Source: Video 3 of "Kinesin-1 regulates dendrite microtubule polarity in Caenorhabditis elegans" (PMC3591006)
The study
The authors image fluorescent markers in two bipolar neurons of living worms, DA9 and PHC, to learn how microtubules are oriented in axons and dendrites, and compare wild type with motor-protein mutants.

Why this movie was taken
It is the wild-type record for the PHC sensory neuron dendrite. EBP-2 (worm EB1) fused to GFP binds transiently to growing microtubule plus-ends, so moving spots report the direction in which dynamic microtubules grow. L4 worms were anaesthetised with levamisole on agarose pads and filmed with a 63x objective. Single panel, greyscale; contrast appears inverted, so darker means more GFP. The caption puts the cell body to the left; the PHC dendrite points posteriorly, so it should run to the right. Methods give 8 frames per second for 25 s (200 frames), displayed at 10x speed. There is no printed clock or scale bar.

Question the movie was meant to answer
Do EBP-2::GFP spots move along the wild-type PHC dendrite, and if so, in which direction relative to the cell body and how often?

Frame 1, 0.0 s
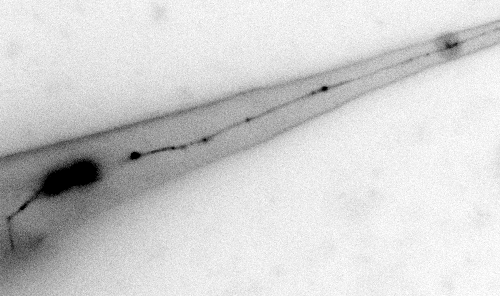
The PHC sensory neuron sits in the tapering tail of the worm with its two processes leaving opposite ends of the soma. The cell body is packed with EBP-2::GFP to the point of saturation, and its two-lobed outline could hide a second labelled cell. The dendrite runs posteriorly into the tail spike, while the process leaving the anterior side and bending sharply is probably the axon, heading for the ventral nerve cord.

Microtubules in these processes serve as tracks: kinesins generally walk toward plus ends and dynein toward minus ends, so polarity helps determine what cargo each process receives. EB1-family proteins recognise the freshly added tubulin at a growing plus end and fall off as that lattice matures, so a growing end appears as a moving comet. Comets heading for the soma would mean plus-end-in microtubules, and comets heading for the tail tip plus-end-out. In other work, worm dendrites are often largely minus-end-out.

At this instant the dendrite carries a faint continuous signal, probably soluble EBP-2, punctuated by several dense spots, the largest just beyond a very faint proximal stretch. The larger ones may be swellings or aggregates, the smaller ones comets. One frame cannot separate these or reveal direction; only movement will.

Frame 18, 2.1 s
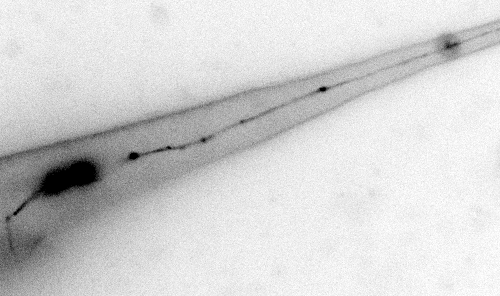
Microtubules in the two processes appear to be growing in opposite directions relative to the soma. In the dendrite, the small EBP-2 spot midway between the larger mid-dendrite spots advances steadily toward the cell body, and a fainter one nearer the soma probably does the same. The whole worm drifts slightly that way too, but these spots outrun the soma and the stationary spots. These are probably comets on plus-end-in microtubules, matching the minus-end-out arrangement described in other worm dendrites.

In the presumed axon, a dense spot moves away from the soma toward the bend and lengthens as it goes, as expected for a plus-end-out microtubule or several plus ends close together. This supports calling that process the axon.

The largest dendritic spots hold their places, so they are more likely swellings or accumulations of EBP-2 than single growing ends. Two or three tracks in two seconds suggest a polarity but not yet a frequency.

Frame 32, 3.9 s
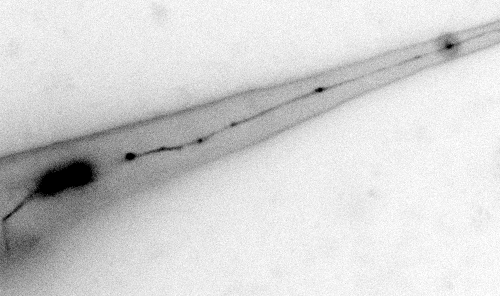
Plus ends in the dendrite keep growing toward the soma, which strengthens the plus-end-in reading. The small mid-dendrite EBP-2 spot closes on the stationary accumulation ahead of it, and the fainter proximal one narrows its gap to the large spot near the soma. Both gains exceed the worm's slow drift, so these look like persistent comets. The large accumulations keep their spacing with the cell body and do not behave as growing ends.

A faint streak also becomes clearer in the distal dendrite, just on the soma side of the accumulation near the tail tip. It may be another inward-growing end, but it is too weak and recent to count.

In the presumed axon, the outward-moving comet gets most of the way from the soma to the sharp bend by about 3 s, then slows abruptly and hardly advances, staying just short of the bend as it begins to weaken. No distinct spot emerges beyond it. The microtubules may be pausing there or losing EBP-2 as growth stops, or they may continue too faintly to follow.

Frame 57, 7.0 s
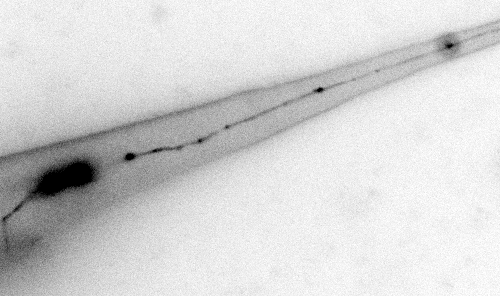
Plus ends in the dendrite are still growing toward the soma, and the evidence is cleaner now because the worm has almost stopped drifting while the large EBP-2 accumulations and cell body hold still. Against those landmarks, the mid-dendrite and proximal comets each close about a fifth of the gap to the accumulation ahead. Their similar advance fits two microtubules polymerising at comparable rates, with neither showing an obvious catastrophe.

More growing ends may be appearing. Faint EBP-2 spots become visible on both sides of the large mid-dendrite accumulation, and another between the proximal comet and the next stationary spot. They could be new nucleation, rescue of shortened microtubules, or comets coming into focus, but their displacement is too small to assign direction. The distal streak fades without a traceable path, so it remains uncounted.

In the presumed axon, small densities reappear between soma and bend, suggesting further growth there, though I cannot follow one reliably.

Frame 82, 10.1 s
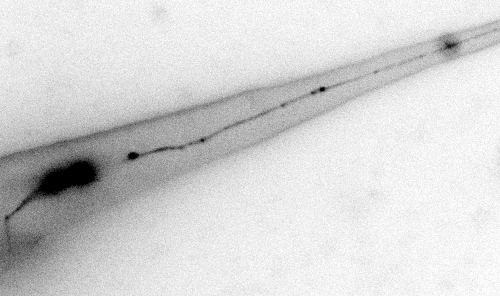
The growing ends in the dendrite are turning over: two earlier comets weaken while others become traceable, all heading toward the soma. The long-followed mid-dendrite EBP-2 spot drops to roughly half its contrast by about 9 s, but a faint remnant keeps creeping inward to 10 s, still short of the accumulation ahead. The proximal comet advances a little further and is lost from about 9 s, well before the large accumulation near the soma. Loss of EBP-2 is what slowing, pause or catastrophe would produce, because the stabilising cap is no longer renewed, though drifting out of focus is possible.

Meanwhile, a small spot separates from the soma side of the large mid-dendrite accumulation at about 8.5 s and moves further from it by 10 s. The faint spot ahead of it also gains on the soma, despite a slight tailward drift of the worm. The accumulation may therefore be a site where plus ends start or regrow, or one may simply have emerged from its glare. On the tail side of that accumulation, a faint spot moves steadily toward it throughout these three seconds, so plus-end-in growth also occurs in the distal dendrite. Another faint spot appears at about 9 s just somaward of the next accumulation. One near the tail accumulation has no reliable track. No outward-moving comet is evident in the dendrite, and none can be followed in the presumed axon.

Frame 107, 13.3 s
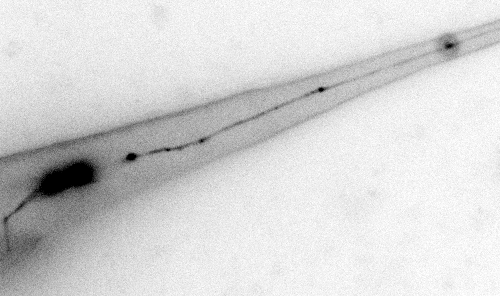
Plus-end growth toward the soma is now under way at several places along the dendrite at once. The clearest track is the spot between the two mid-dendrite accumulations. It advances steadily and gains on the accumulation ahead by more than the slight somaward drift of the worm, so one microtubule is probably polymerising without interruption.

The spot that separated from the large mid-dendrite accumulation keeps growing away from it, widening the gap by about half again before it weakens near 13 s. A second EBP-2 density appears behind it from about 12.4 s, suggesting that more than one plus end starts at, or emerges from, that accumulation. The distal comet keeps moving inward but fades. Nearer the soma, a new spot sharpens from about 11.3 s and moves inward, probably a fresh or rescued plus end.

From about 12 s a faint density also extends from the first large accumulation toward the soma, into the dim proximal stretch. It may be a plus end growing there, but it is diffuse and has no clear path yet.

No outward comet is evident in the dendrite, so the plus-end-in reading holds. The presumed axon still yields no track.

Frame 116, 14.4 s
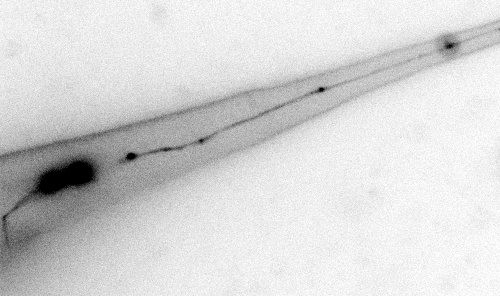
Plus ends in the dendrite are still growing toward the soma, but one of the best-followed ones appears to stop. The EBP-2 spot between the two mid-dendrite accumulations makes little clear progress, weakens after about 14 s and is no longer distinct from the shaft by 14.4 s. A pause or catastrophe would remove its EBP-2 this way, so the growth inferred earlier as uninterrupted has probably ended, although the tissue around the soma also shifts slightly and focus loss could contribute.

Nearer the soma, the recently sharpened spot edges inward by more than the accumulations on either side of it, while becoming fainter. This adds weak support for a short plus-end-in growth event. A faint spot also appears on the soma side of the tail accumulation by about 14.3 s, but it has no track yet.

No outward comet is evident in the dendrite, and the presumed axon shows only a persistent density at its bend, which moves with the tissue.

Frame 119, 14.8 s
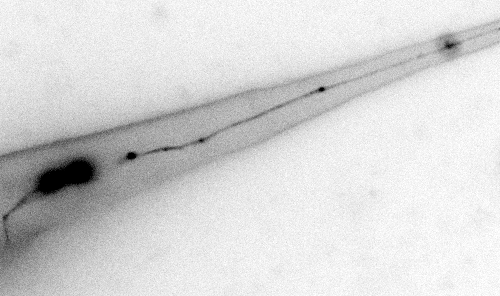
The tissue around the soma is being pulled headward and dorsally, and this outruns any microtubule growth in these 0.4 s. The soma is displaced by a few percent of its own length, most strongly at about 14.6 s, and the presumed axon with its bend is pulled dorsally at the same time. The nearest dendritic accumulation barely follows and the distal dendrite stays still. Residual contraction of body-wall or hindgut muscle despite the levamisole is a likely cause, although no muscle is visible here. This is local tissue deformation, not transport.

No new growth event can be resolved. The faster dendritic comets so far have covered only about three hundredths of the gap between the two proximal accumulations each second, so even a healthy one would barely move here. The faint EBP-2 spot nearer the soma keeps its place between its two neighbouring accumulations within that limit, which fits either growth or a pause. The spot on the soma side of the tail accumulation persists without a measurable shift.

The comet that vanished between the mid-dendrite accumulations does not return as a distinct spot, which makes a brief flicker less likely but does not separate catastrophe from focus loss.

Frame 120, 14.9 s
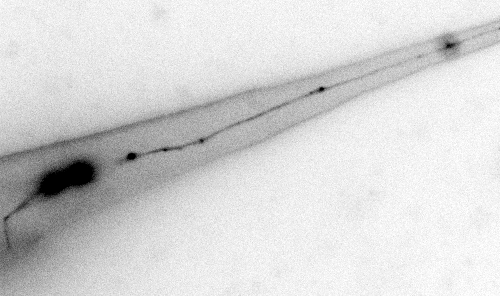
The tail tissue around the soma springs back within about 0.1 s, far too fast for microtubule growth to explain. The soma and the presumed axon, including its bend, shift together ventrally and tailward and return almost exactly to where they lay before the pull of the preceding half second. The nearest dendritic accumulation barely follows, and the distal dendrite stays put, so this is local deformation rather than drift of the whole worm. Release of a brief contraction of body-wall or hindgut muscle, with elastic recoil of the tissue, is a likely explanation, since levamisole holds worm muscle contracted without necessarily abolishing every twitch. The muscle itself is not visible here.

The soma is therefore a poor landmark for this step, because its gap to the first accumulation returns to its earlier width without any transport. The faint EBP-2 spot between the two proximal accumulations shows no movement beyond the uncertainty, and the spot near the tail accumulation persists in place. Neither the plus-end-in reading nor the comet count changes.

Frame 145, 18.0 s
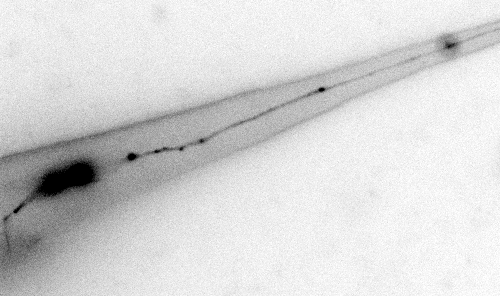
Plus ends are growing away from the soma in the presumed axon and toward it in the dendrite, so the two processes again show opposite polarity. In the presumed axon, an EBP-2 density becomes distinct from about 15 s, strengthens, and has passed the midpoint between soma and bend by 18 s. Soma and bend stay nearly still, so twitching cannot explain it. Like the first axonal comet it is dense and elongated, suggesting several plus ends growing together, and it supports plus-end-out microtubules there.

In the dendrite, the spot between the two proximal accumulations keeps growing inward, covering about an eighth of the gap between them. A second comet becomes separate behind it by about 16 s and follows, so the spot near the original position is a new or newly resolved plus end, not one that stayed. A third appears further back at about 16 s and also moves inward at a similar pace, perhaps a fresh or rescued end. In the distal dendrite, the faint spot near the tail accumulation moves steadily toward the soma.

The faint density somaward of the first accumulation has moved toward the soma and fades by about 18 s. It is probably a comet crossing the dim proximal stretch, although it is diffuse. No outward dendritic comet is evident.

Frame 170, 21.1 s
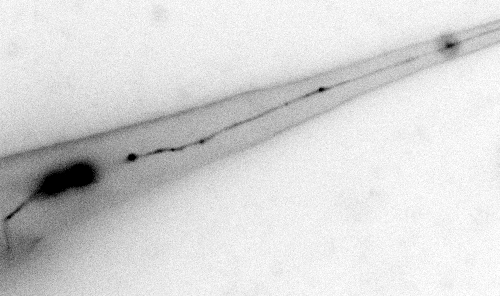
Plus ends are growing outward in the presumed axon and inward in the dendrite, so the opposite polarity now rests on cleaner tracks. The dense axonal EBP-2 comet advances while soma and bend hold still, and its leading edge is just short of the bend by 21.1 s. It has slowed somewhat compared with its run nearer the soma. This second long outward run strengthens the plus-end-out reading.

In the dendrite, the rearmost of the three proximal comets continues toward the soma while the flanking accumulations stay fixed, covering about a tenth of the gap between them. It is therefore probably a genuine plus-end-in microtubule. Of the pair ahead, the follower advances almost as far. The leader moves a little further and is lost at about 20 s, at nearly the same place where the first proximal comet was lost near 9 s. Both may have paused or undergone catastrophe there, although the shaft is also fainter beyond that point, so focus or a thinner process could contribute.

The distal comet that set out from near the tail accumulation keeps moving inward but becomes too faint to follow closely. Faint spots appear on the soma side of the large mid-dendrite accumulation from about 20 s, possibly new or rescued ends, but I cannot link them into a track.

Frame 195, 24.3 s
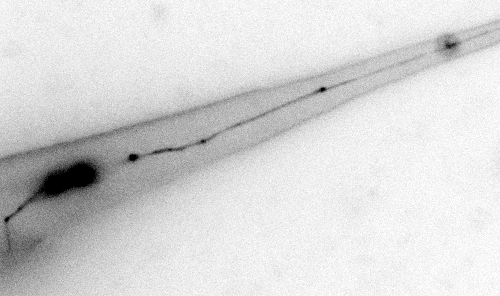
Plus ends in the dendrite keep growing inward but more slowly, while the axonal comet reaches the bend. Between the two proximal accumulations, both remaining EBP-2 comets still shift somaward even as the neighbouring accumulations drift a little tailward, at roughly half their earlier pace. The leading one loses contrast close to where two earlier comets were lost, while the rear one stays distinct. Slowing fits plus ends approaching pause or catastrophe, though a blurred shaft limits the reading of the leader. On the soma side of the large mid-dendrite accumulation, one faint spot disappears by about 22 s without a track, and another further somaward edges inward briefly before fading near 23 s.

In the presumed axon, the comet slows further as it closes on the bend and becomes a compact, still dense spot there by about 24 s. None can be followed beyond it. Paused plus ends normally lose EBP-2, so its persistence suggests very slow growth or EBP-2 retained at the bend. A fresh density strengthens about a third to half of the way from soma to bend from about 24 s. It may be another plus-end-out microtubule, but it has no outward track yet.

Across the record, the traceable dendritic comets move toward the soma and none clearly moves outward. About nine inward events are well supported in roughly 25 s, with several weaker ones.

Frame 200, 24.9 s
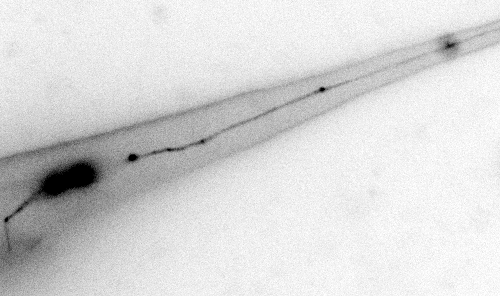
No new direction of microtubule growth can be read from this last 0.6 s, which is too short for a plus end to move far. Between the two proximal dendritic accumulations, the rear comet remains distinct about midway and shifts inward by no more than the measurement uncertainty. The fainter one on its somaward side persists weakly. Both had been advancing toward the soma, so slow growth or a recent pause is more likely than a stable deposit.

In the presumed axon, the dense spot holds at the bend, and the small density part-way between soma and bend does not measurably advance, so another outward-growing microtubule remains possible but unconfirmed.

The record therefore ends with plus-end-in growth in the dendrite and plus-end-out growth in the presumed axon. If most dendritic microtubules share that polarity, dynein could carry cargo from the soma into the dendrite, as inferred for vesicles in the mostly minus-end-out DA9 dendrite (PMC5399302), but transport was not imaged here.

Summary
In this PHC neuron, dynamic microtubules grow toward the soma in the dendrite and away from it in the presumed axon. EBP-2::GFP binds each growing plus end and is lost when growth stops, so comets report polarity. Two dendritic comets advance somaward from the start. The mid-dendrite one gains on fixed landmarks, weakens near 9 s and can be followed faintly to about 12 s, while the proximal one is lost at about 9–10 s. Others follow along most of the dendrite: one between the mid-dendrite accumulations stalls and fades by about 14.4 s, one leaves the large mid-dendrite accumulation from 8.5 s, and distal ones move inward from about 5 and 14 s. Three more run through the proximal dendrite, from about 11 s and (two of them) 16 s; the first is lost near 20 s and the other two slow before the end. Pause or catastrophe probably ends these runs, though focus loss is possible. Axonal comets run outward at 0–3 s, stopping just short of the bend, and from 15 s, reaching the bend at about 24 s. A third density near 24 s has no track. The large dendritic accumulations hold their places apart from tissue drift. A local pull on the soma between 14.3 and 14.9 s ends in a rapid recoil.

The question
Yes: EBP-2 spots move along the dendrite, and every track I could assign runs toward the cell body, so this movie answers direction clearly for the growing microtubules it resolves. The best evidence is the comets that move steadily relative to the stationary accumulations for five seconds or more, including the two from the start and the three proximal ones after 11 s. I count about nine well-supported inward events in 25 s, roughly one every three seconds over the imaged dendrite, and several weaker ones. Faint, merging and defocused spots make this a lower estimate, and without a scale bar it cannot be expressed per length. One diffuse density next to the first accumulation may spread tailward in the first 3–4 s, but it is not a distinct comet. Rare outward comets, and the polarity of stable microtubules lacking EBP-2, remain untested. The result agrees with the 90% minus-end-out microtubules reported for the DA9 dendrite (PMC5399302).

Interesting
First, dendritic plus ends may start and stop at particular sites. Two proximal comets first become distinct about midway between the proximal accumulations (11 and 16 s), two are lost at nearly the same place further somaward (9 and 20 s), and a third slows there by the end. Spots also leave the large mid-dendrite accumulation at 8.5 and 12.4 s. These could be sites of nucleation, rescue or catastrophe. The proximal shaft signal is also stronger between the start and end points, so a thicker or better-focused segment could contribute. Confidence is low; longer kymographs with tubulin and γ-tubulin markers would test it.

Second, axonal comets are denser and longer than most dendritic ones, move up to about twice as fast in mid-run, and slow at the bend. The first fades just short of it and the second remains there as a dense spot. Several plus ends may grow together, and the bend may favour slowing or pausing. I am fairly sure of the appearance, unsure of the cause. Z-stacks, electron microscopy and laser cutting on either side of the bend would help.

Third, only one faint, diffuse density moves somaward into the dim stretch between first accumulation and soma (about 12–17 s), and none was seen to reach the soma. Most inward growth may end earlier, or that stretch may lie out of focus. Confidence is low; volumetric imaging with a membrane marker would separate these.

